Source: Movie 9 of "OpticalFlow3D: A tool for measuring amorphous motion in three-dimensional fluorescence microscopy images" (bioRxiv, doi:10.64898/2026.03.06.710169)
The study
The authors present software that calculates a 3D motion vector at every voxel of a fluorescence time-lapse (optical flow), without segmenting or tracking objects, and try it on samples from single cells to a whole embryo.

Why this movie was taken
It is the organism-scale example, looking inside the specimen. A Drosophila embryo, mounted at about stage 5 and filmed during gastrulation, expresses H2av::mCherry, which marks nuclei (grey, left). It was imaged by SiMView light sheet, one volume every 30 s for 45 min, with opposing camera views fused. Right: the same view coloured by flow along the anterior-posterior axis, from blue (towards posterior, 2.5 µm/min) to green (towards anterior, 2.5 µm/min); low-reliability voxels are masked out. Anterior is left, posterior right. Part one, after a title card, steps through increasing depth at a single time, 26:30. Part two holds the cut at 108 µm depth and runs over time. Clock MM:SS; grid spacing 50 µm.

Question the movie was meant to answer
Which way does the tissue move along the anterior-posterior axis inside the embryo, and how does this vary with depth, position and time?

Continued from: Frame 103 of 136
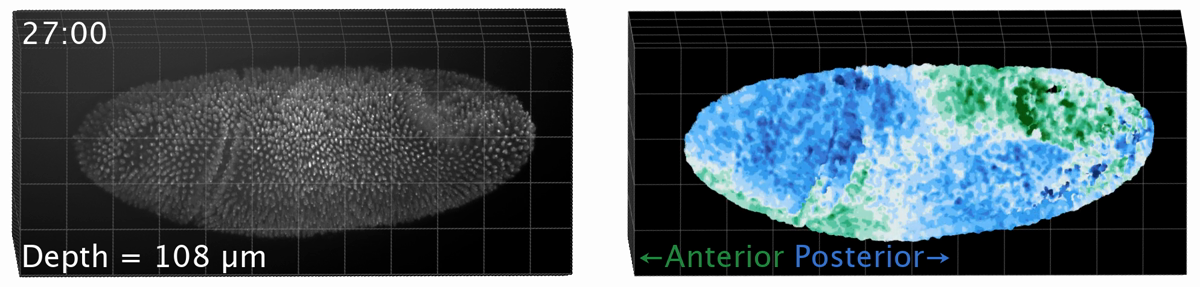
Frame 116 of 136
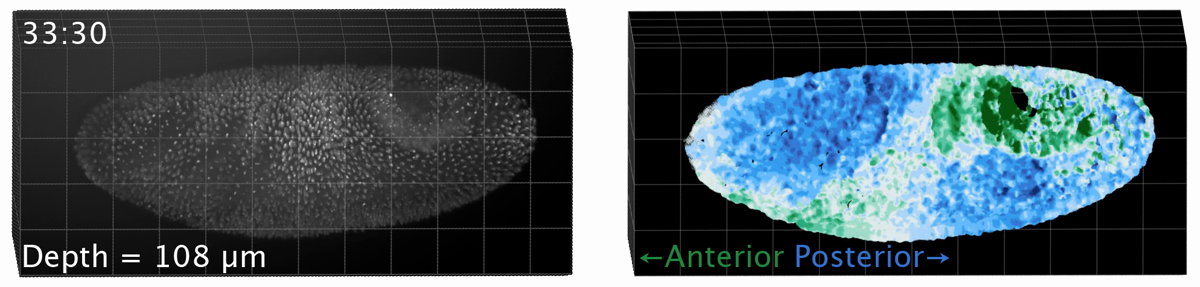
The posterior midgut pocket keeps advancing along the dorsal side while germband cells below stream tailward, as expected for a germband extending around the pole. Its curved front moves roughly 35 µm in 6.5 min, and the fastest headward tissue there broadens sharply after 31:30. The masked hole behind this front enlarges, probably because the pocket interior has too few H2av nuclei to track.

Behind the front, the flow map breaks into small opposed patches by 32:30, but the tissue does not: individual nuclei keep moving together headward and dorsally. They speed up to roughly 10 µm/min along the axis, from about 5 shortly before, stepping nearly a nuclear spacing between volumes, which probably defeats the flow calculation. Many nuclei here and in a thinned-out head patch are compact and bright, probably early cycle 14 mitoses, which in other embryos begin in the head about 20 min into gastrulation (PMC12527948).

The cephalic furrow's double row fades from this cut by 33:30 although head cells still move tailward. A slanted, crowded band persists at its site in the companion surface view, so the fold is probably obscured rather than undone. Between head and pocket, trunk nuclei are compressed: dorsal nuclei about 115 µm apart along the axis at 28:00 are about 95 µm apart by 32:00, and they also slide ventrally. No new transverse fold is clear.

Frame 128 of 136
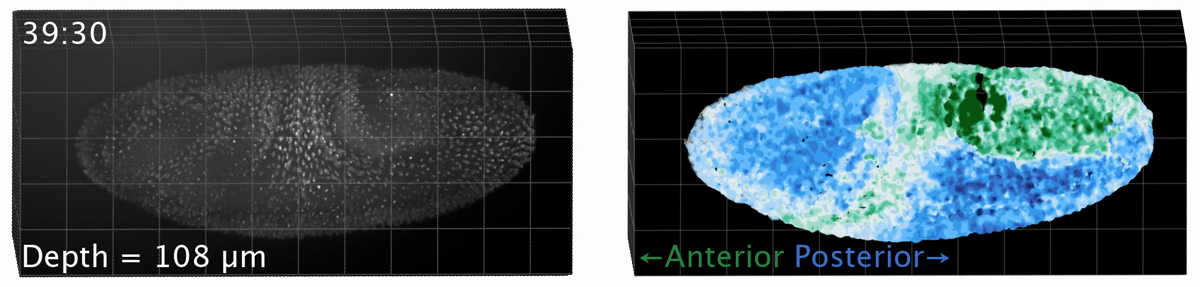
The whole dorsal posterior streams headward as germband extension continues. Nuclei there slow from roughly 10 µm/min along the axis to about 6, and the map's opposed patches are largely gone by 36:30; headward flow then reads as coherent nearly to the posterior pole. What recovered is therefore the measurement more than the flow. Germband cells below keep moving tailward across a sharp boundary, at about 4 µm/min, as expected if tissue is feeding around the pole. H2av nuclei there look denser again, which would fit a completed wave of divisions.

The midgut pocket's curved front advances roughly 40 µm in 6 min, faster than the map's colour range can show. Trunk nuclei ahead crowd into narrower transverse bands, and headward speed there is striped. Both strengthen the case for compression and perhaps early dorsal folding, though no groove is resolved.

Tailward head motion weakens, and the ventral headward stream thins. The anterior circulation therefore fades while the posterior one persists, so the two are not rigidly coupled.

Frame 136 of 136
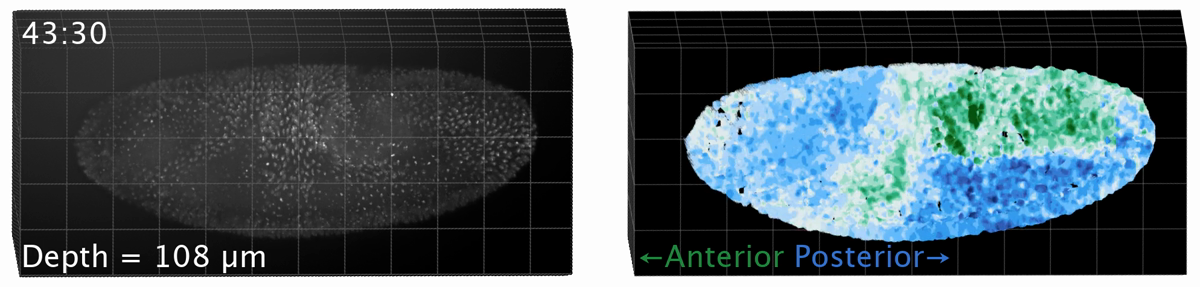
The embryo is still extending its germband, but the dorsal stream is losing speed. The tissue moving headward beyond the map's range shrinks from most of the midgut pocket's front to a few remnants, and the pocket advances only about 15–20 µm in 4 min, slower than before. Germband cells below still run strongly tailward across the same sharp boundary, so their flow does not slow in step. Resistance from compressed dorsal cells, or a shift toward sideways or inward movement, could explain this; the slower phase known in other embryos may be beginning. Cells ahead of the pocket are now nearly still.

The masked hole closes as a small notch opens in the dorsal margin above the pocket, probably through reshaping of its mouth, though better tracking could also fill the hole.

Tailward head motion keeps fading. Headward motion leaves much of the ventral margin but persists in a patch behind the former furrow, so the anterior circulation has shrunk and shifted rather than simply thinned.

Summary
The embryo folds and stretches one closed epithelium inside a rigid shell, so tissue moving one way is largely balanced by tissue moving the other. At 01:30 H2av nuclei form an unfolded lattice with slow drift. By 10:00 dorsal nuclei converge slowly from both ends toward mid-embryo, the nuclear flow known from late cellularization (PMC1794437). From about 13:00 dorsal-posterior cells move headward, and a pocket, probably the posterior midgut invagination, shows by 15:30–17:00. Lateral and then ventral cells stream tailward from about 17:00, as expected for germband extension. The cephalic furrow's double row resolves at 19:30–20:30, before dorsal head cells surge tailward from about 21:30; lateral trunk nuclei slide ventrally from 20:00–21:00. By 23:00–24:00 ventral cells near the furrow move headward, completing two opposed circulations. The pocket travels forward along the dorsal side while trunk nuclei ahead of it crowd together. The flow map behind its front turns patchy around 32:30–33:30, but nuclei there keep moving headward together. By 43:30 the dorsal stream slows and the anterior circulation fades, while the germband still runs tailward. The driving forces were not measured.

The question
The movie answers partly: clearly for direction by position and time, less so for speed and depth. At 26:30, dorsal-posterior tissue moves headward above tailward germband cells. The fastest headward tissue lies along the midgut pocket (about 90–105 µm in, frame 25), while the far flank's surface moves mainly tailward (frames 34–39). In the head, tailward motion dominates the far flank, but headward motion dominates the near flank's lower cells (frame 11). The companion surface view shows the ventral midline turned toward the viewer, so this contrast is mostly ventral against dorsolateral tissue. Over time, weak drift (frames 52–69) becomes strong opposed streams (frames 86–136). Depth is limited because yolk has few nuclei, so midplane cuts largely show the far wall from inside. Speed is limited because fast nuclei move several times faster than the map reads. Motion inward or around the circumference is not coded.

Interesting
1. The cephalic furrow's double row appears at 19:30–20:30 while head cells are nearly still, and the dorsal head stream starts about a minute or more later. Folding may help pull the head tailward, or the stream may be return flow from the germband and ventral furrow. The order is fairly sure, the cause unsure. Compare head flow in buttonhead or eve mutants, which lack the furrow, and in embryos with germband extension blocked.

2. Dorsal-posterior nuclei speed up to roughly 10 µm/min around 33:00, just when the flow map breaks up and nuclei look compact. The motion is coherent, so the patches are very likely a measurement failure; whether divisions contribute to the burst is a guess. Image faster than every 30 s, recompute the flow, score mitoses, and compare string mutants, which block these divisions.

3. Dorsal nuclei converge from both ends before any fold. This broad flow is known, but whether it pre-compresses the dorsal tissue that later crowds between head and pocket is open. Test it by blocking one end's movement before gastrulation and measuring later crowding.

